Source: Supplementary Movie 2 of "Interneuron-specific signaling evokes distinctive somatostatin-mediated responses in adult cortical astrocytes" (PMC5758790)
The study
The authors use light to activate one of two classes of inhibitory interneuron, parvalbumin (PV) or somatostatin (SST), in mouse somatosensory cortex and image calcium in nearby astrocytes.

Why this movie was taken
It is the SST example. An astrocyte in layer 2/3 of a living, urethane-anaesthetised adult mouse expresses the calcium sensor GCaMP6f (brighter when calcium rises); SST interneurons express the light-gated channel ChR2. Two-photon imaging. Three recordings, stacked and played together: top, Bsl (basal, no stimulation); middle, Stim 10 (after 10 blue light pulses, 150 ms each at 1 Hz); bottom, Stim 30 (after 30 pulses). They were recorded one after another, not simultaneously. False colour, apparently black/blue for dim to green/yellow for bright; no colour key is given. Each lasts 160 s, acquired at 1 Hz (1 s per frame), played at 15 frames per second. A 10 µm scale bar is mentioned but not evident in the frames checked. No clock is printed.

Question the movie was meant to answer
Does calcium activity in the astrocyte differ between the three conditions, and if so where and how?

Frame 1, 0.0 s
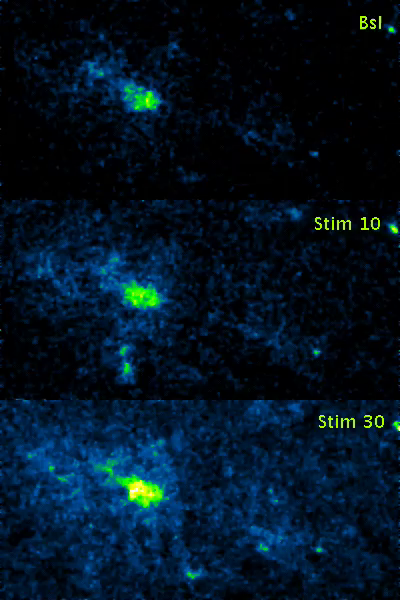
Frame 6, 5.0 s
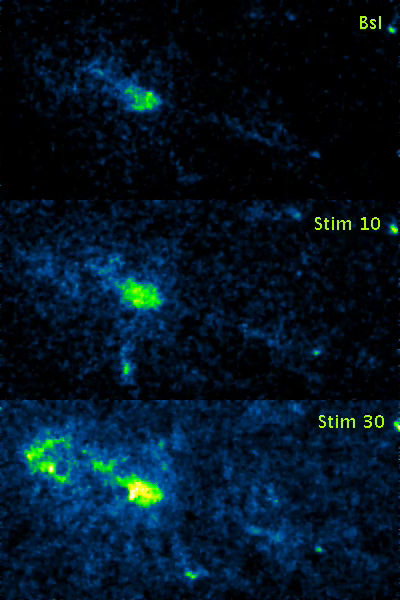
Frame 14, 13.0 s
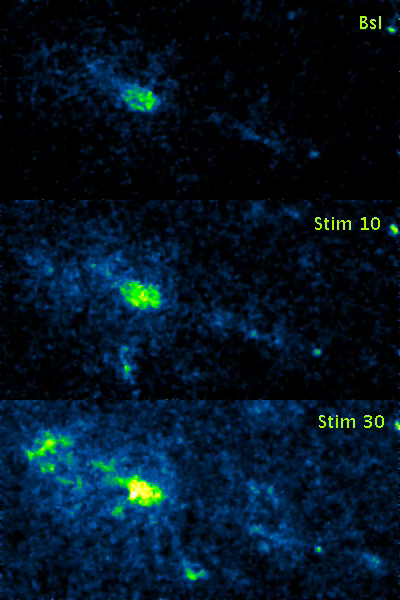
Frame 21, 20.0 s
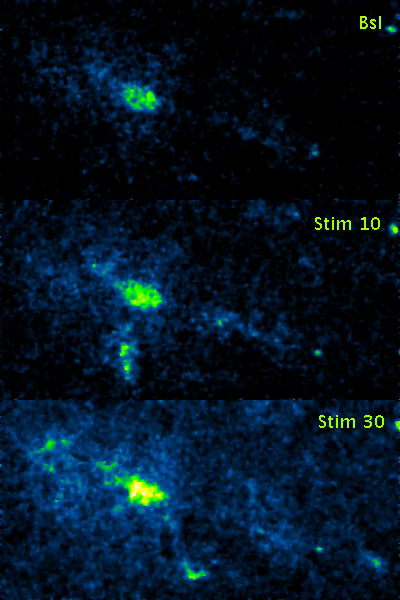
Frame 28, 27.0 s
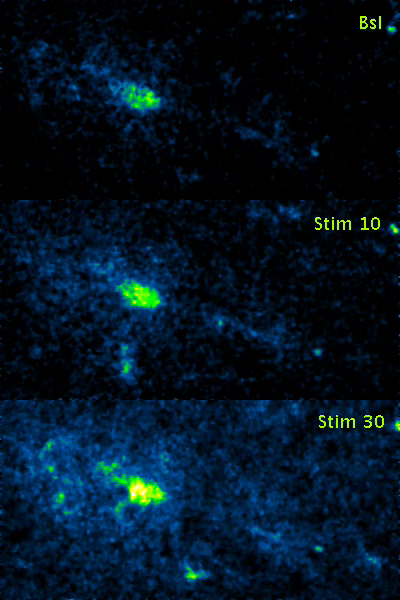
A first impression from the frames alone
One microdomain appears to hold calcium high for about 90 s and then switch state. Seen: in Stim 10 one spot stays bright from the start to about 91 s and is nearly gone by 94 s, while its immediate neighbour comes and goes. In Stim 30 the matching process is dark until about 71 s, then stays raised with partial dips to the end. At Bsl this place is at most a faint streak. Both durations far exceed the display smoothing. Established: many astrocyte microdomain transients last seconds to tens of seconds. Inference: the site may have a sustained state fed by membrane entry or continued IP3 production. Focus drift, or a process from another cell, could mimic a switch.

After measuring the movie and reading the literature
One astrocyte branch holds a minute-long brightness plateau
In one astrocyte of a living mouse, a small stretch of branch that was dark before stimulation stayed bright, probably with calcium, for at least 90 seconds in one later recording and at least 88 seconds in another, while the rest of the cell hardly changed; why it did so is untested.

The missing tests come first. The movie has no calcium-insensitive label, its frames are smoothed over about 10 s, and each switch happens once. It therefore cannot prove that calcium is steady, that light caused the change, or that the site has two stable states. Membrane entry and continued IP3 production are untested.

What is seen is one process in one astrocyte. It is raised for at least 88 s in both post-stimulus recordings and dark in the one baseline recording. After 10 pulses a spot below the cell body is bright from the first frame to about 90 s, then falls from 107 to 19 display units. After 30 pulses the same place is dark until 72 s, steps up, dips once and stays up. Both steps exceed all 336 control boxes in their recording.

Focus drift is not a simple answer. At each switch the soma, a fixed dot, another process and the field change by at most 6%. Texture around the process is as stable across the switch as at other times, and the spot fades in place. Against this, landmark centroids wander 1-3 px, and the process slides about 2.7 px during the 30-pulse plateau, so a small local movement remains possible.

Three results narrow the claim. Under a looser criterion a few other sites also stay up for over 60 s. The baseline panel is clipped, so a dim process could be hidden there. And simulated transients every 8-10 s would look nearly flat after this smoothing, although trains slower than about 15 s would not. 'Raised' is supported; 'held steady' is not settled.

The link to SST cells is weak. The second rise comes 72 s into the recording, against a mean delay of about 15 s in the paper's slices. A comparable plateau, with some rise of the main shaft, follows 30 PV pulses in Movie 1. Movie 3 cannot test it.

The paper probably outlined this site in Fig. 1e, but no plotted trace matches it. Fig. 2 and Supplementary Fig. 17 report peaks, frequency and amplitude, not duration.

Plateaus are known: half of astrocytes in anaesthetised rat cortex had ones over 50 s, mean 160 s, unstimulated, and processes in mouse slices show plateau and long-lasting responses. What is left as new is confinement to one process in vivo and its return in a second recording, in one cell. I score it a new case of a known kind.

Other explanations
1. Train of brief transients blurred together (about 40%; calcium still raised, so it overlaps the best explanation). For: simulated 5-8 s transients every 8-10 s leave 2-11% ripple, against 7-9% observed; Fig. 1e shows one microdomain with clustered peaks on a raised level. Against: periods of 15 s or more leave 27-51% ripple.
2. Focus shift or local movement of a static process (about 15%). For: no reference dye, landmark wander of 1-3 px, sideways slide of about 2.7 px in Stim 30. Against: stable landmark intensity, local texture no worse across the switch than elsewhere, spot fades in place.
3. Process of another cell (about 15%; compatible with a real plateau). For: not joined to the soma in this plane. Against: within the cell's territory; sparse labelling in the paper.
4. Decoding or contrast artefact (under 3%) for the steps within a recording. For the 'absent at baseline' comparison, clipping matters more: a dim resting process could be hidden.
5. Spontaneous plateau unrelated to stimulation (about 50%; overlaps with 1 and the best explanation). For: plateaus are common without stimulation in anaesthetised rat cortex; late onset. Against: absent in this cell's one baseline recording.
6. Light or laser injury (about 5%). Against: the Stim 10 plateau reversed; the paper's no-stimulus imaging control found no change in events (Supplementary Fig. 12 legend), but it counted peaks, not plateaus.

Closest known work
Nearest: PMC387267 (Hirase 2004; opened passages). Anaesthetised rat cortex; plateaus defined as over 50 s; 52% of cells had one in 10 min, mean 160 s, without stimulation. Same: in vivo cortex, anaesthesia, time scale. Differs: scored per cell with Fluo-4 AM, rat. Left as new: confinement to one process whose soma is steady, and its presence in two separate recordings, in one cell.
PMC5660282 (Taheri 2017; opened passages). Mouse cortical slices, ATP; single-peak, multi-peak, plateau and long-lasting responses in soma and processes; plateaus linked to store-operated entry. Differs: slice, applied ATP, no repeat across recordings. It makes process plateaus and the membrane-entry idea already known.
PMC7721441 (opened passages). Fly microdomains reuse hotspots but last 5.5 s.
PMC8533159 (opened passages). Review: durations vary; sustained signals in prolonged stimulation and after seizures.
PMC8216559 (opened passages). Same laboratory's review; no minute-long microdomain in passages returned.
PMC4632942 (opened, no match).
PMC5057345 (GABA evokes long-lasting astrocyte oscillations; title; not openable): relevant and unread.

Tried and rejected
- Simple focus or gain change: not supported by landmarks, window correlations, local texture or fading in place; small local deformation remains possible.
- Chance brightness change: rejected by 336 control boxes per recording.
- Uniqueness of the site: narrowed; it fails at a 40% criterion.
- Neighbour 'comes and goes' as switching: one transient near 21 s on a half-raised level.
- SST specificity: not supported, a similar event follows PV stimulation.
- Matching to a plotted Fig. 1e trace: none fits.
- Undoing the smoothing: not attempted, because the autocorrelation is not that of a plain box average.
- Mitochondrial pore idea: two searches found no paper on process plateaus.

